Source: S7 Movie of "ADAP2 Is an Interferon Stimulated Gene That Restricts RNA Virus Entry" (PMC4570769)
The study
The authors study ADAP2, a GTPase-activating protein for the small GTPase Arf6 that binds phosphoinositides. They express tagged ADAP2 in cultured human cells, ask where it localizes and how it moves, and separately test whether it affects infection by several RNA viruses.

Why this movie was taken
It is one of a set in which tagged ADAP2 is filmed together with a marker of one endosomal or lysosomal compartment. Here U2OS cells were co-transfected with GFP-ADAP2 (green) and mRFP-EEA1 (red, a marker of early endosomes); overlap appears yellow. No virus or drug treatment is mentioned for this movie. Imaging was done about 48 h after transfection, in a 37°C, CO2-controlled incubator microscope, with one image every 10 min. The file has 50 frames in a single merged panel of 252 by 254 pixels. There is no printed clock or scale bar, and the scale is not stated.

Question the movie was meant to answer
Where are the ADAP2 and EEA1 signals in living cells, how do they move, and to what extent do they share the same structures over time?

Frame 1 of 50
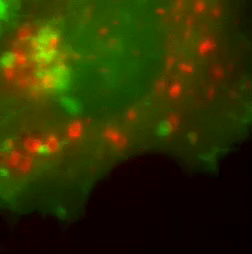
Part of a U2OS cell is sorting internalized membrane through its endosomes, and the experiment asks whether ADAP2 works on the EEA1 compartment or a different one. From other work, EEA1 docks on early endosomes by binding Rab5 and PI3P, and tethers them for fusion. ADAP2 binds phosphoinositides through its PH domains and speeds GTP hydrolysis on Arf6, which governs traffic and actin at the plasma membrane.

At this moment the two proteins occupy largely separate structures. EEA1 marks many discrete endosomes around the nucleus, the broad oval region with few puncta; some are large, perhaps enlarged by fusion or by EEA1 overexpression. ADAP2 is partly diffuse, with far fewer bright bodies, including an elongated one beside the nucleus. It is also enriched at points along the scalloped cell margin, where it may be bound to plasma membrane or ruffles.

The signals overlap most in a juxtanuclear cluster, but crowding and out-of-focus light there could mimic shared membranes. Elsewhere, ADAP2 bodies sit against EEA1 endosomes, one wedged between two of them, suggesting contact, docking or mere proximity. One frame cannot distinguish these, and at 10-minute intervals many fast endosome movements will be missed.

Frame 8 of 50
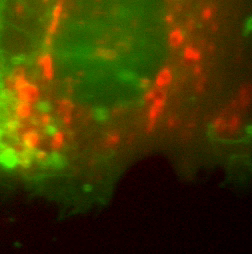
ADAP2 is coating the limiting membranes of large vesicles that mostly lack EEA1. The compact bodies noted earlier gave way to hollow rings, clearest about 50 minutes in, when several sat together near the margin. Their size and position suggest macropinosomes, which form from ruffles, but swollen late endosomes are possible and no fluid tracer was used. The group was no longer together ten minutes later, so these vesicles move, or turn over, faster than the sampling can follow. Now ADAP2 forms a curved edge beside EEA1 endosomes there, perhaps ruffle membrane or part of a large vacuole.

EEA1 endosomes also change: some appear as rings themselves, and they cluster and disperse around the nucleus, consistent with tethering and microtubule transport, though fusion is not resolved. The juxtanuclear overlap seen at first has partly separated into adjoining EEA1 and ADAP2 areas, favouring crowding over fully shared membranes. Some mixed spots remain, so brief exchange is possible.

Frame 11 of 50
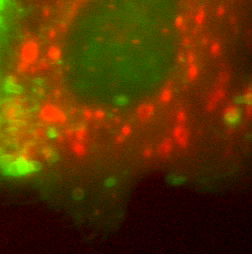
The cell keeps producing or delivering ADAP2-coated vesicles to its thin margin, and at least one of them has carried EEA1. Twenty minutes ago, a hollow vesicle near the notch in the cell edge had both coats around the same rim, EEA1 strong and ADAP2 faint, with a solid EEA1 endosome against it. In HeLa cells, virus-containing macropinosomes acquire Rab5 and EEA1 within minutes and soon lose them [PMC4973667], which would fit. Ten minutes later it was no longer recognizable, and ADAP2 rings with little EEA1 lay beside the notch and in the peripheral lobe; it may have shed EEA1, or others replaced it.

Fewer rings remain now. One faint ring in the lobe has EEA1 within it, and near the opposite side a larger vesicle has EEA1 concentrated at one end, where docking or movement between exposures could look the same.

Turnover is not uniform: a bright ADAP2 vesicle, probably the same one, has stayed beside juxtanuclear EEA1 endosomes for about 30 minutes without obvious mixing, so proximity alone does not make the membranes merge. EEA1 endosomes there have gathered into larger bodies, with tethering and fusion unresolved. Most structures still carry one marker.

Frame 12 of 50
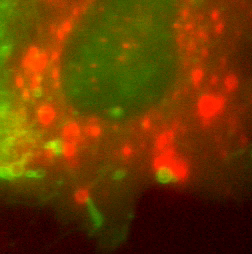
EEA1 endosomes have gathered into much larger assemblies over these ten minutes, and ADAP2 membranes touch some of them without taking on the same coat. On the side of the nucleus toward the notch, scattered EEA1 endosomes have given way to two bright masses. Tethering by EEA1, possibly boosted by overexpression, would explain this, though saturation and focus hide whether they fused. The mass at the notch cups an ADAP2 ring, perhaps the vesicle seen nearby before. EEA1 signal over the ring could be recruitment or blur from its neighbour.

In the peripheral lobe, where the faint mixed ring lay, an EEA1 vesicle now abuts a tapered ADAP2 profile. If they descend from that ring, ADAP2 membrane may be separating from it as a tubule, as in Arf6-linked recycling elsewhere. A stretched macropinosome that merely arrived there is equally possible. The ADAP2 body at the nuclear edge stayed put, still free of obvious EEA1.

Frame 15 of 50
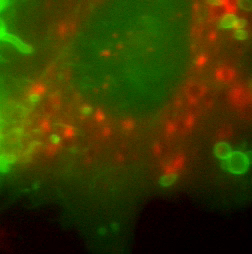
The big EEA1 masses came apart within ten minutes into smaller endosomes, some of them hollow. This favours reversible tethering or clustering over complete fusion at the previous time point. EEA1 looks weaker everywhere now, but the cell-free background dimmed with it, so this last dimming is mainly a change in intensity rather than loss of EEA1 from membranes.

ADAP2 meanwhile coats two large, touching vesicles near the margin with little EEA1 on their rims. They appeared within the last ten minutes beside an area where ADAP2 had formed a broad band next to an EEA1 ring. Newly closed macropinosomes from ruffling membrane would fit, though the vesicles may have entered from outside the view. Exchange of EEA1 for ADAP2 on that ring is possible, but no intermediate was caught.

At the notch, ADAP2 vesicles stayed beside EEA1 endosomes while their number and shape changed, so contact persists or recurs without a full change of coat. The lobe pairing was brief, leaving my tubule idea unsupported. The ADAP2 body, probably the same one, slid along the nuclear edge to lie close to an EEA1 endosome, still distinct from it.

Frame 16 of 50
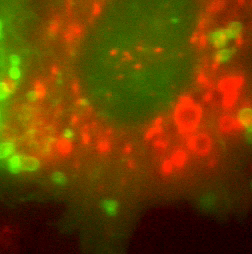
EEA1 endosomes have swollen between the nucleus and the margin, where thick EEA1 rims now surround large vacuoles. One lies close to where a smaller EEA1 ring was ten minutes ago. The vacuoles exclude diffuse ADAP2 and appear as round holes in its haze, so their larger size does not rest on EEA1 brightness. Homotypic fusion, perhaps helped by EEA1 overexpression, could build such bodies. EEA1 is brighter everywhere, including outside the cell, so the stronger signal by itself does not report recruitment.

The touching ADAP2 vesicles have left their position. A vesicle carrying both signals now lies nearby, against an EEA1 endosome. One of the pair may have moved inward and begun acquiring EEA1, but overlap in depth would look similar. I see no evidence that the pair became the large EEA1 rings.

On the opposite side, a finger-like ADAP2 structure has given way to rounded vesicles, perhaps macropinosomes closing from a ruffle, or simply new arrivals. Most ADAP2 vesicles still lack a clear EEA1 coat.

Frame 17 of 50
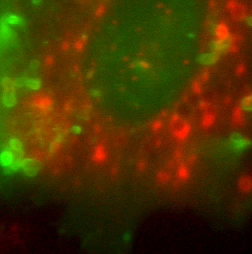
The thick EEA1 rims have gone from most of the large vacuoles within ten minutes. Round holes in the diffuse ADAP2 remain between nucleus and margin, so some large compartments probably persist with less EEA1, as maturing early endosomes do when they lose Rab5 effectors. Break-up of others into the smaller EEA1 bodies now around them is equally possible. One ring has its EEA1 concentrated in a crescent, which could be a Rab5/PI3P-rich domain or a smaller endosome tethered against a vacuole. EEA1 intensity also fell across the field, which exaggerates the loss.

The two-marker vesicle at that side, probably the same one, still carries both, with ADAP2 along its lower rim. Persistence makes chance overlap less likely and gives modest support to EEA1 acquisition by an ADAP2 vesicle. Conversely, an ADAP2 body on the other side of the nucleus stayed nearly in place while the EEA1 endosome touching it was lost from contact, with no evident coat change.

ADAP2 also appears in a tapered structure with diffuse signal near the margin, possibly a ruffle or a new vesicle, while its opposite clusters rearrange.

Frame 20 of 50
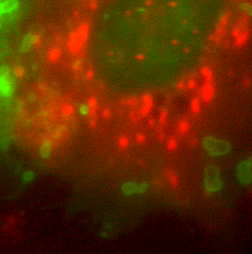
The cell has filled its margin with a fresh set of ADAP2-coated vesicles, still largely separate from the EEA1 endosomes. Where ADAP2 formed a tapered, diffuse patch, round ADAP2 rings were present ten minutes later and then bunched together. This supports the ruffle-to-macropinosome reading, though no closure was caught. They are now spread out, fainter and less round, as if losing fluid and membrane tension or being pulled by motors; the dimming could be coat loss or focus. A touching pair at the margin has become dumbbell-shaped, so fusion is possible but unresolved.

EEA1 endosomes gathered into thick, elongated bodies, then gave way to smaller ones nearer the nucleus, again suggesting reversible tethering with inward transport. The nucleus itself has moved away from the margin, so the cell body is shifting too. EEA1 also flanks dark round compartments that carry neither marker clearly.

Beside the nucleus, a small ADAP2 vesicle has kept close to EEA1 endosomes for 30 minutes without an obvious coat change. The mixed tint on marginal rims probably owes much to raised EEA1-channel background.

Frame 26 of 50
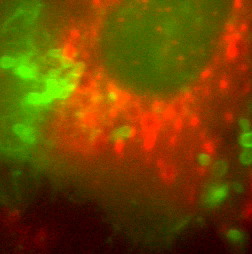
ADAP2 vesicles have built up into a dense cluster beside the nucleus over this hour. They began as scattered rings and stretched profiles on that side, then packed together at the border of the EEA1-rich juxtanuclear zone. The territory holding most of them has two to three times the diffuse ADAP2 of the cytoplasm below the nucleus but less than half its EEA1. It is therefore probably a neighbouring cell expressing mostly ADAP2, abutting or overlapping this one. If so, missing EEA1 coats there mean little, and the packing need not be inward transport in this cell. Fine ADAP2 vesicles and streaks meanwhile run through the EEA1 zone itself, too crowded to assign to shared membranes.

One ring within the cluster carried both markers around the same rim 20 minutes ago. Ten minutes later, one ADAP2 ring nearby lacked an EEA1 rim and another overlay a bright EEA1 body, while EEA1 was dimmer across the field. Either could be its successor, so loss of EEA1 is not established.

The small ADAP2 vesicle at the nuclear edge, probably the same one, has persisted another hour, and another below the nucleus now touches two EEA1 endosomes. Marginal vesicles have turned over again.

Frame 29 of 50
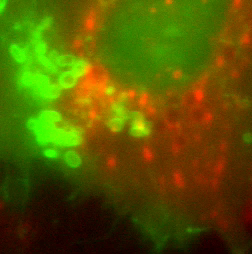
ADAP2 vesicles are packing beside the nucleus while the peripheral store runs down, and the two coats still mostly stay apart. The packed cluster resolved into many separate rings 20 minutes in, so it is a crowd of individual vesicles rather than one fused compartment. These have now regrouped into two dense masses, where saturation hides any fusion. Both lie largely in the EEA1-poor, ADAP2-rich territory, so a neighbouring cell may own many of them, and their lack of EEA1 is then uninformative. ADAP2 is also brighter in the nuclear region, so exposure, focus or expression contributes to the gain.

On the opposite side, within the EEA1-expressing cell, the marginal rings thinned out while small ADAP2 vesicles appeared against a long EEA1 assembly, then mixed vesicles appeared beneath the nucleus. Inward transport, probably by dynein, would link these steps, though identity is uncertain. One of those mixed vesicles now has EEA1 at its centre between ADAP2 rims, which could be a docked or overlying endosome as easily as a shared membrane.

The EEA1 assembly itself dispersed within the last ten minutes. The small nuclear-edge vesicle gained EEA1-like signal once, then lost it, so contact or overlap there was transient.

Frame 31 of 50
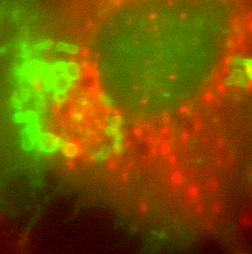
Large ADAP2 vesicles now ring the EEA1-rich juxtanuclear zone, and much smaller ones lie inside it. Within the zone, a dozen or so fine ADAP2 puncta and rings stand out against a broad EEA1 haze, as they have over the last 20 minutes. The zone is thus a shared neighbourhood, although the fine ADAP2 and EEA1 patterns do not clearly coincide. It is probably pericentrosomal, where dynein would collect early endosomes, and crowding could hold larger vesicles at its border. Some of these may belong to the ADAP2-rich neighbour. The lower ADAP2 mass opened into separate rings within ten minutes, so it was not one fused compartment. The mixed vesicles beneath the nucleus drew out into a chain along the zone's other side.

A vesicle at the zone's lower edge is strong in both markers, but ADAP2 outlines it while EEA1 fills it. A small shared membrane or an EEA1 endosome lying over an ADAP2 ring could both produce this.

Two large EEA1 bodies formed below the nucleus and were gone ten minutes later, leaving smaller endosomes, again suggesting reversible clustering or focus change. ADAP2 vesicles also entered view on the nucleus's opposite side, so the supply is not exhausted.

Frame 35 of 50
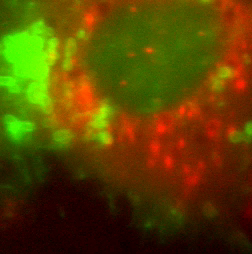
The EEA1-rich juxtanuclear zone has persisted for another 40 minutes while the ADAP2 vesicles around it kept regrouping, so the two compartments share a neighbourhood more than a membrane. The ADAP2 masses loosened into separate rings over 10-20 minutes, then packed into a larger, saturated mass. That argues for reversible crowding, though fusion within the new mass would be hidden. The ADAP2 chain beneath the nucleus gathered within ten minutes into a cluster that has stayed at the zone's border, perhaps held by tethering or balanced motors.

The strong two-marker ring was not retained. An EEA1-dominated body lay near its position 20 minutes in, then ADAP2-dominated vesicles did, so coat exchange is possible but replacement by neighbours is as likely.

On the nucleus's far side, ADAP2 vesicles reached the nuclear edge and remained there, consistent with continued inward transport. Below the nucleus, large EEA1 bodies formed and gave way to smaller ones without clear ADAP2, so this clustering does not seem to require much ADAP2 on the membrane.

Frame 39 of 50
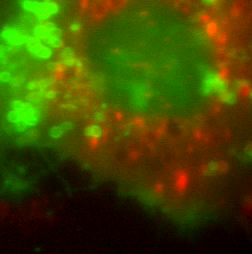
The large ADAP2 mass has opened back into separate groups of rings, starting within about 20 minutes. Most of its vesicles therefore stayed individual, and reversible crowding explains the mass better than wholesale fusion.

The cluster beneath the nucleus gained EEA1 for two consecutive time points. Now an ADAP2 ring sits against a distinct EEA1 endosome there, so docking fits better than a lasting common coat, although a transient EEA1 stage remains possible.

The EEA1-rich zone held until ten minutes ago, then faded. EEA1 intensity dropped across the whole field, outside the cell too, which explains part of this. The zone also lost about a quarter of its signal relative to the rest of the cell, so some EEA1 endosomes there may have dispersed or left focus. The small ADAP2 vesicles and short streaks within it were already present during the past half hour; they are simply easier to see.

An ADAP2 patch overlying the lower nucleus has persisted for 30 minutes, perhaps on membrane above or below it. On the far side, ADAP2 vesicles brightened at the nuclear edge, beside rather than within EEA1 endosomes.

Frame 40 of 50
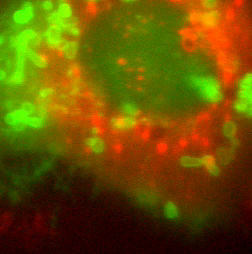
ADAP2 vesicles are being stretched into sausage shapes on both sides of the nucleus while EEA1 endosomes regroup around it, and most membranes still carry one dominant marker. Below the nucleus on the far side, where an ADAP2 ring sat against an EEA1 body ten minutes ago, a hollow, elongated ADAP2 profile now meets a body carrying both signals, with another ADAP2 vesicle beyond it. Motor pulling, tubulation or docking of several vesicles could produce this; continuity between them is unresolved.

A large, lobed ADAP2 mass has entered from outside the view, probably as clustered vesicles. The ADAP2 body at the nuclear edge has brightened, and an EEA1 assembly now extends toward it from above without obvious coat mixing. ADAP2 over the lower nucleus has shrunk to its border, beside a two-marker body.

EEA1 brightened throughout the field, outside the cell too, so its apparent return to the juxtanuclear zone is mainly intensity. Relative to the rest of the cell, the zone is still about as weak as ten minutes ago, so partial dispersal of its endosomes, or a focus change there, remains possible.

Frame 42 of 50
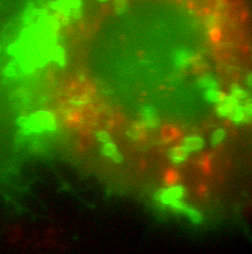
ADAP2 vesicles are packing together again, while EEA1 endosomes hold their places around the nucleus. Beside the nucleus, stretched profiles and rings bunched within ten minutes and now form a large saturated mass; earlier masses reopened into rings, so renewed crowding is likelier than fusion.

On the far side, the nuclear-edge ADAP2 body resolved into two, so it was probably at least two vesicles. These now touch the lobed cluster, which has moved inward as a loose group of vesicles. A small EEA1-bearing spot at the junction could be a docked endosome. The EEA1 assembly above narrowed to a rod, then a single body. EEA1 dimmed everywhere, including outside the cell, so the faintness is mainly intensity; several large EEA1 bodies below the nucleus still stand out clearly from the cytoplasm.

The sausage-shaped profile gave way to two touching vesicles, with EEA1 at their contact and now within one, which suggests repeated docking or overlap. At the margin, several ADAP2 rings gathered beside an EEA1 endosome, then became a bright body with a tail, perhaps a tubule or aligned vesicles, and the endosome stayed distinct.

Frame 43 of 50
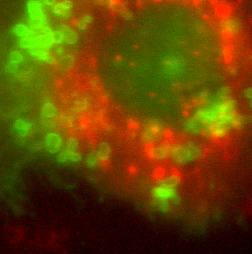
The packed ADAP2 vesicles have come apart again. Within ten minutes, the lower mass beside the nucleus opened into separate rings spread along the border of the EEA1-rich zone, and rings also emerged around the upper mass, whose core is still saturated. This again supports reversible crowding, with little wholesale fusion.

On the far side, the nuclear-edge vesicles and the lobed cluster have drawn into one compact group, probably by continued inward transport. EEA1 endosomes now fringe it, with the strongest overlap at its lower edge, where docking or early EEA1 acquisition are both possible. The touching pair has probably become the row ending against an EEA1 body, its tint more mixed than before.

EEA1 rose across the field, cell-free areas included, while ADAP2 haze fell, so some of that mixing is an intensity effect. The marginal ADAP2 tail is gone, leaving a short-lobed body and a ring against EEA1 endosomes; a retracted tubule or dispersed vesicles would fit.

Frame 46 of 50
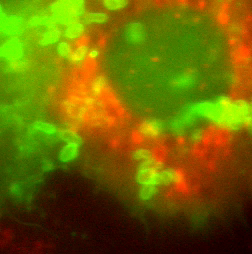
The large ADAP2 vesicles are loosening at the edge of the EEA1-rich juxtanuclear zone, while the fine ADAP2 structures inside it persist. These small rings and streaks were there before this interval and have only changed shape, so they are not newly arrived. A small bright ADAP2 vesicle, probably one body seen three times, did move: it left the upper mass and came to the zone's tip. Short-range transport would fit. Both signals rose by more than a third in the last ten minutes, so the more mixed look of the zone does not show EEA1 acquisition.

Vesicles of the upper mass surrounded or formed a large, dark-centred ring for two time points; now smaller vesicles lie there, one touched by EEA1. Shrinkage or rearrangement is possible.

On the far side, the ADAP2 group has drawn into a band along the nuclear edge, perhaps pulled by motors. Near the margin, ADAP2 rings stayed bunched beside EEA1 endosomes through three time points without taking on a common coat, supporting repeated docking. An ADAP2 body has overlain the upper nucleus for about 20 minutes, possibly a vesicle outside the focal plane.

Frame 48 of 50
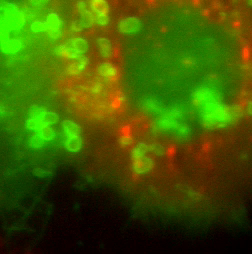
The far-side ADAP2 group has split in two, while vesicles elsewhere regroup. The band along the nuclear edge broke within ten minutes into a compact cluster and a separate patch, which has since spread into blurred lobes beneath the nucleus. Motors pulling vesicles in different directions would explain this better than fission of one long membrane, though the lobes are too blurred to resolve. The EEA1 fringe looks weaker around them, but EEA1 dimmed everywhere in the last ten minutes, outside the cell too.

The upper ADAP2 mass shed rings that now line the nuclear edge and the top of the EEA1 zone, which has kept its strength relative to the rest of the cell. Beyond the zone, in the ADAP2-rich, EEA1-poor territory, ADAP2 rings packed into a bunch beside a touching pair. Almost no EEA1 is seen there, but if this is a neighbouring cell with little EEA1 to recruit, that says nothing about whether clustering needs it.

Near the margin, the bunched rings stretched toward an EEA1 row, then rounded up again. One ring now encloses an EEA1 spot, which could be docking, overlap or a small shared domain.

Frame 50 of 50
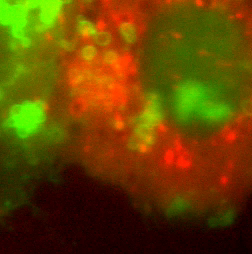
The cell ends as it has behaved throughout: ADAP2 vesicles crowd, travel and touch EEA1 endosomes while most keep their own dominant marker. In the ADAP2-rich, EEA1-poor territory, the ring bunch packed within ten minutes into a saturated ball, with small EEA1 spots only at its edge. The touching pair faded from view. Brighter ADAP2 haze there now ends at a straight edge beside the EEA1 zone, which supports a separate, neighbouring cell.

The far-side compact cluster has persisted as a large blurred ADAP2 mass over the lower nucleus, with no matching EEA1 structure; it probably lies above or below the focal plane. The other lobes, with marginal rings, gave way to a column of small ADAP2 rings along the nuclear edge, tipped by an EEA1 body. Continued regrouping would explain both. New ADAP2 bodies at the margin suggest continued supply there.

The juxtanuclear EEA1 zone has kept its relative strength. ADAP2 rings at its top look mixed, but EEA1 forms no rim matching theirs, only haze. An EEA1 ring without clear ADAP2 lies at its lower edge. Overall, the movie supports recurrent contact and perhaps brief EEA1 stages, rather than one shared compartment.

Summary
ADAP2 coats large, mobile vesicles that travel and cluster among EEA1 endosomes but mostly remain distinct from them. In other work, EEA1 binds Rab5 and PI3P and tethers early endosomes, while ADAP2 restrains Arf6.

At 0 min, ADAP2 was partly diffuse, with a few bodies and some enrichment at the margin. By about 50 min it outlined hollow rings there, probably macropinosomes formed from ruffles, though no closure was caught. EEA1 endosomes repeatedly enlarged and became smaller again; at 150 min swollen, thick-rimmed ones also excluded diffuse ADAP2, so their size was real. EEA1 dips that also darkened the cell-free background (frames 15, 39, 42 and 48) are mainly intensity changes.

From about 190 to 280 min, ADAP2 vesicles gathered beside an EEA1-rich, probably pericentrosomal zone, and until 490 min their clusters packed and reopened into rings, arguing against wholesale fusion. Many lay where diffuse ADAP2 was about twofold higher and EEA1 about threefold lower, probably in a neighbouring cell. Fine ADAP2 vesicles also lay inside the zone from at least 160 min onward.

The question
The movie answers this largely, at low resolution. ADAP2 lies mainly on round or stretched vesicles, with diffuse signal, some at the margin and fine structures near the nucleus; EEA1 lies on separate puncta and rings, plus haze around the nucleus. Both populations move and meet repeatedly, but most structures keep one dominant marker. In sampled frames, 3-12% of ADAP2 structure area overlapped EEA1 structures, against 4-10% when one signal was displaced. In the companion LAMP1 movie the same measure gave 33-68% against 11-20%, so these vesicles look more late-endosomal than early. Clear shared rims were rare (frames 9 and 24). Wide-field blur, saturation, overexpression, 10-minute sampling and the probable EEA1-poor neighbour limit any distinction between coat exchange, docking and overlap in depth.

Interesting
1. ADAP2 vesicles pack into dense masses that reopen into rings (frames 26-29, 35-39 and 42-43). This could reflect reversible tethering or motor-driven crowding. I am fairly confident of the reopening, less of the cause or of which cell owns every mass. Faster confocal z-stacks with a cell-outline marker and nocodazole or dynein inhibition would test it.

2. Large ADAP2 rings appear near the margin, sometimes after broad, ruffle-like ADAP2 patches (frames 6, 15 and 17-20), suggesting macropinosomes. Confidence is moderate. Fluorescent 70-kDa dextran, an actin reporter and the macropinocytosis inhibitor EIPA would test it; ADAP2 depletion or a GAP-dead mutant would test whether ADAP2 acts in their formation.

3. ADAP2 vesicles might pass through a brief EEA1 stage before gaining LAMP1. Rings carried both markers in frames 9 and 24, and neither could be followed to the next frame. In HeLa cells, virus-containing macropinosomes lose EEA1 within tens of minutes and gain LAMP1 by about an hour [PMC4973667], so 10-minute sampling would miss most of it. Confidence is low. Imaging every few seconds with endogenously tagged EEA1 and LAMP1 and a PI3P probe, then inhibiting Vps34, would separate maturation from docking.

